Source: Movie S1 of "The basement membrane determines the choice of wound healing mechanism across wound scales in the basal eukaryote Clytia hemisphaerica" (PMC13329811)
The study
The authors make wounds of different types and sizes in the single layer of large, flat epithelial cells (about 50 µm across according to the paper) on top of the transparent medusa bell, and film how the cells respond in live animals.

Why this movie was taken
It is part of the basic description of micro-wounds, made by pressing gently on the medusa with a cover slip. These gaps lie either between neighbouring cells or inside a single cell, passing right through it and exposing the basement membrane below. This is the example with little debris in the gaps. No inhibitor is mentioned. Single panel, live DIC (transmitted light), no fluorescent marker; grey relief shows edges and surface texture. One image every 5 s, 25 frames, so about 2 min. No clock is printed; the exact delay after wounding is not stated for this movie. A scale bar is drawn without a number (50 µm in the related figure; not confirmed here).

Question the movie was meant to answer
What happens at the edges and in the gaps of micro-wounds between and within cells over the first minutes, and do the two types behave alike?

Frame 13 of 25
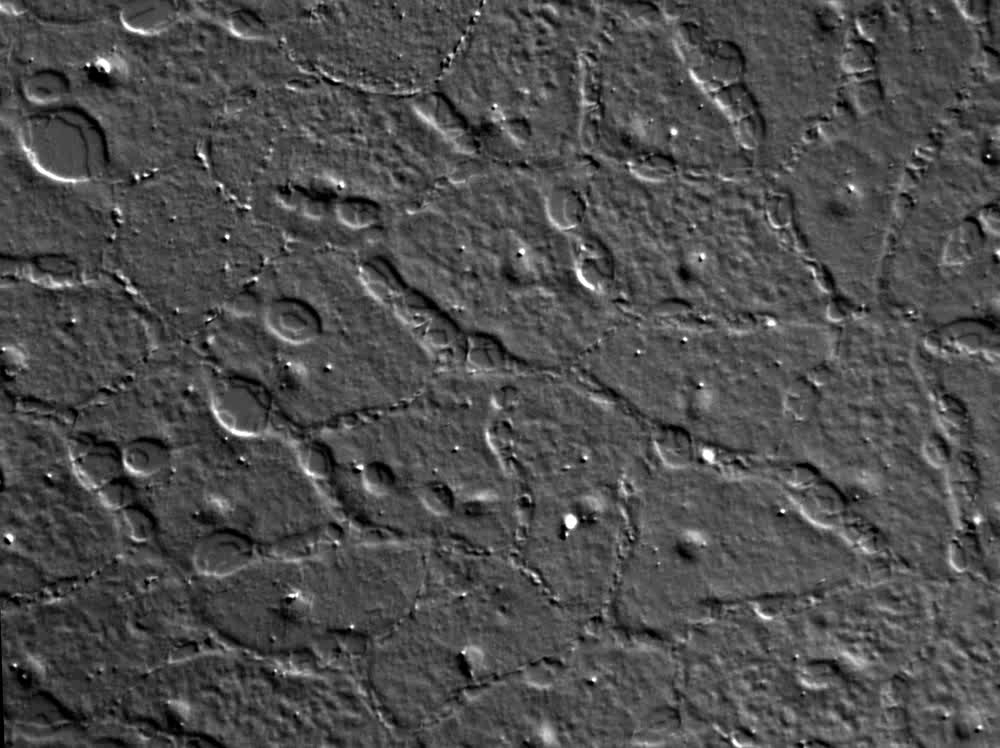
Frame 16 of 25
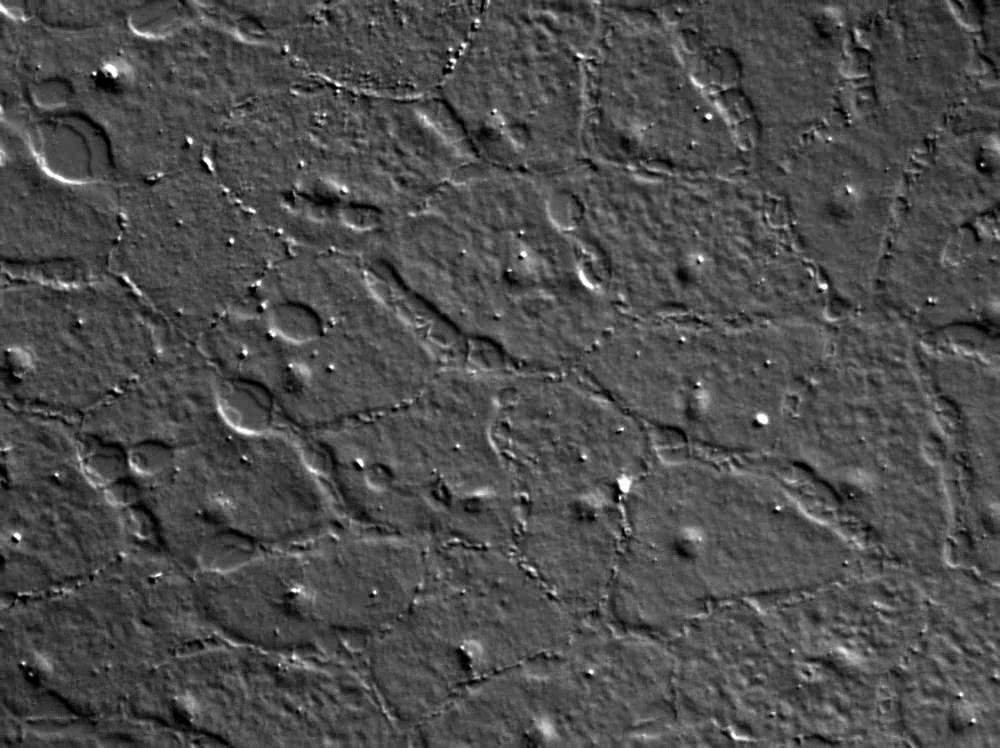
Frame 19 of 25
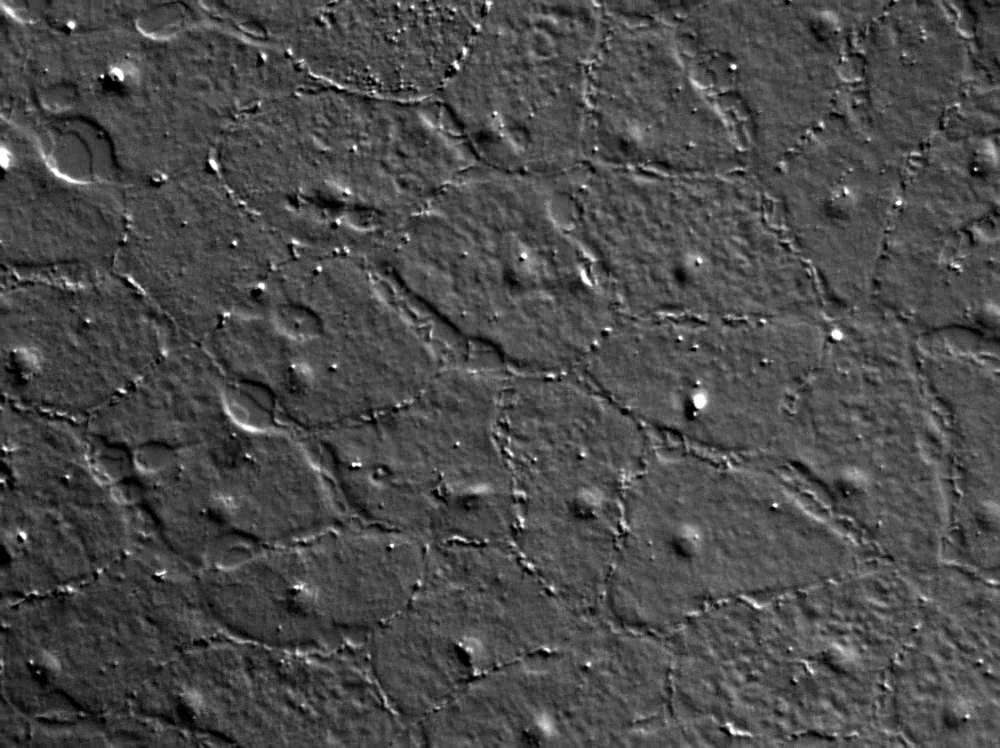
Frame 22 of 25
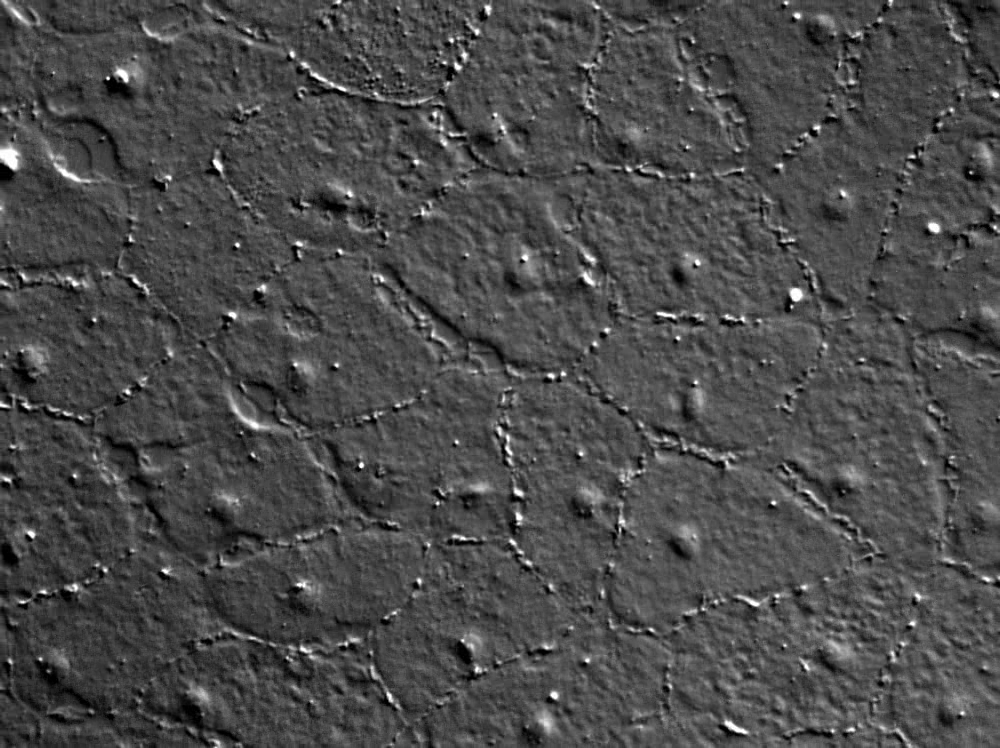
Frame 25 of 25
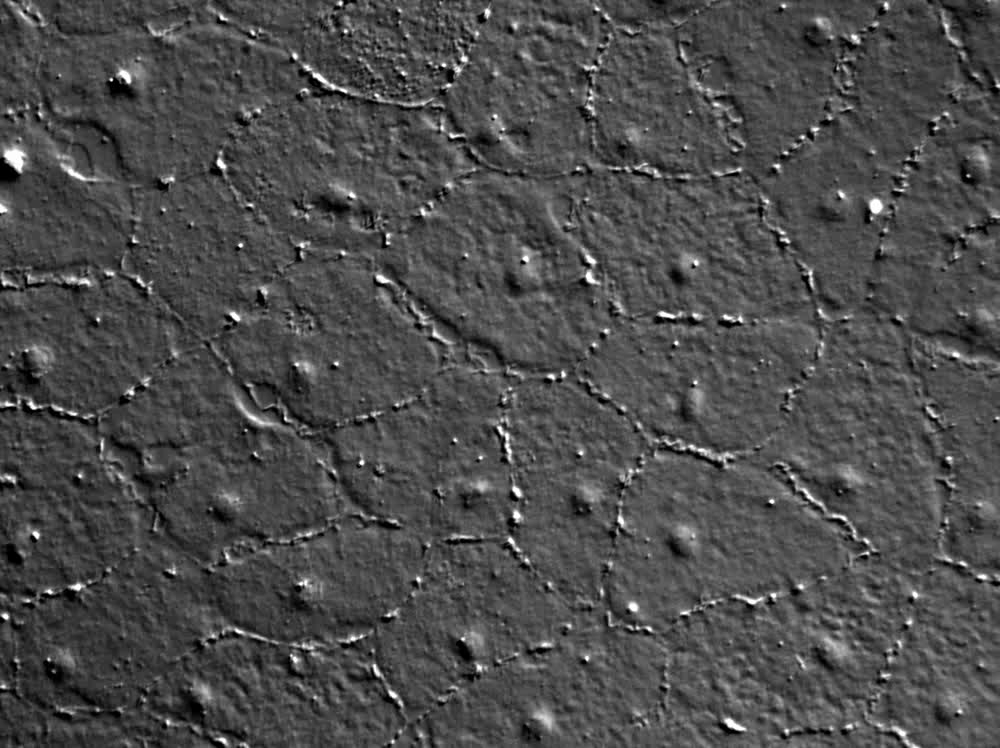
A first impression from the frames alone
A single cell seems to cover its own hole first and contract the patch afterwards. Seen: the thin inner front closes to a spot and vanishes by about frame 16 while the thick rim is still wide. A raised spot then appears, the rim narrows fastest around frames 19-22, and a rough small patch remains by frames 24-25. Known from the notes: in larger wounds of this epithelium, meeting lamellae are followed by myosin II-dependent contraction. Inference: contact between two parts of one cell's own edge may trigger the same switch, without a second cell. Cytoplasm refilling the lamella or passive recoil could also shrink the step.

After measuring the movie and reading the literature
One-cell hole shrinks before its flaps meet
In one filmed hole through a single jellyfish cell, thin flaps from the cell's own edge close it and the patch then puckers, as the paper reports, but the rim was already closing steadily well before the flaps met, so contact does not look like the switch.

The tests that would settle the cause, live myosin or actin imaging and many holes aligned to contact, could not be run. What follows rests on one hole through one cell, plus comparisons.

Clytia's bell is covered by one layer of large flat cells, and pressing can punch a hole right through one. The first reader proposed that the cell covers its own hole first, and that contact between parts of its own edge then switches on contraction.

The visible events are mostly there. The thin inner front closes to a small ring in frames 14-15 and is gone in 16, while the thick rim is still about 36 px wide. A raised spot appears, and a rough patch replaces the rim by frames 23-25. The order is not as claimed. The rim narrows from frame 1 at about 1.1 px per frame and loses 28% of its width before the flaps meet. It then speeds up about 1.35-fold, best fitted at frame 13 or 14; frames 19-22 are not clearly faster than 15-22.

Comparisons argue against contact as the trigger, without excluding a small boost. The teardrop gap, still open, speeds up equally in the same window, though it borders the same cell. Overall 3 of 8 gaps speed up, and one of those only regains its early rate. With low latrunculin A, holes shrink without visible flaps. In the one blebbistatin hole measured, the flaps meet and narrowing slows, but it had narrowed before contact too and speeds up again much later. Gaps in high latrunculin A persist, judged by eye. The sheet as a whole shrinks by about 7%, so recoil contributes. The likeliest account is that flap advance and rim closure overlap; the ring itself is inferred, because DIC shows neither actin nor myosin.

The core idea is already published. Figure 1C shows this very hole, with an arrowhead on the fusion spot. The text describes contact, retraction and rapid contraction inside single cells, with blebbistatin as the test, and for small wounds says contact is not the trigger. The 2017 paper has the multicellular version.

A small residue remains. The paper says the ring does not contract while lamellipodia extend, and Figure S1 keeps 83% of rim area at 1 min. At that time, squared chord width is about 60% in the target and 28-75% across the 8 gaps. One chord per gap is not a traced area, so this is a mild disagreement, not a refutation.

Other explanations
1) Self-contact triggers contraction (first reader): ~10%. For: 1.35x speed-up close to contact in 1 of 1 hole. Against: half the area is already gone; the teardrop gap speeds up equally (-1.12 to -1.54) in the same window while still open (1 of 1 clean comparison, but it borders the same cell, so may be mechanically coupled); the open top-left hole goes -1.00 to -1.33 but was already -1.33 in f1-8, so it is weak evidence; low-LatA holes need no contact, and the tracked one also speeds up late (-0.36 to -0.69 px/frame). The paper argues that contact is not the trigger in small wounds.
2) Authors' model, loss of exposed basement membrane causes retraction and then contraction: ~15% as a strict switch here. For: puckering follows coverage; Fig S1 means accelerate after 1 min. Against: pre-coverage narrowing. A late boost by this route is not excluded.
3) Passive recoil as sole cause: ~10%. For: sheet shrinks ~7%; authors say stretched cells return to smaller area; blebbistatin hole narrows too. Against: rim falls ~50%; gaps persist in high LatA (by eye).
4) Cytoplasm refilling the lamella: ~5% as main cause, likely contributes to late contrast loss. Against: both rim edges move inward.

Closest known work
Nearest, opened: PMC13329811 (source): same hole, same cover-then-contract sequence in one cell; differs in saying the ring does not contract while lamellipodia extend. Left as new: only that in this one hole the rim narrows during lamella advance.
PMC5735930 (opened, keyword passages; Kamran 2017): multicellular Clytia wounds; lamellipodia meet and zipper, then myosin II-dependent contraction; differs in needing several cells.
PMC8185649 (opened, keyword passages): a single endothelial cell seals a transcellular hole by WAVE/Arp2/3-driven edge advance; no post-contact contraction in the passages read.
PMC5490010 (abstract only): actomyosin cable around transcellular tunnels in endothelial cells, there limiting widening.
Henson 2002, sea urchin coelomocytes (not opened; via the editor's letter): full-thickness holes close by lamella alone.

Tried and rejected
Peak rate at frames 19-22: not separable from 15-22. First multi-hole kymographs mis-centred (montage title row), discarded and redone. SmallB tracker merges after closure and the low-LatA dark edge jumps in the first ten frames, so those slopes are not used. Top-left hole as proof of contact-free speed-up: weakened, it only regains its early rate. Image drift and sheet shrinkage: too small to explain the rim. Two further blebbistatin holes were plotted but not tracked. The coelomocyte paper was not found.

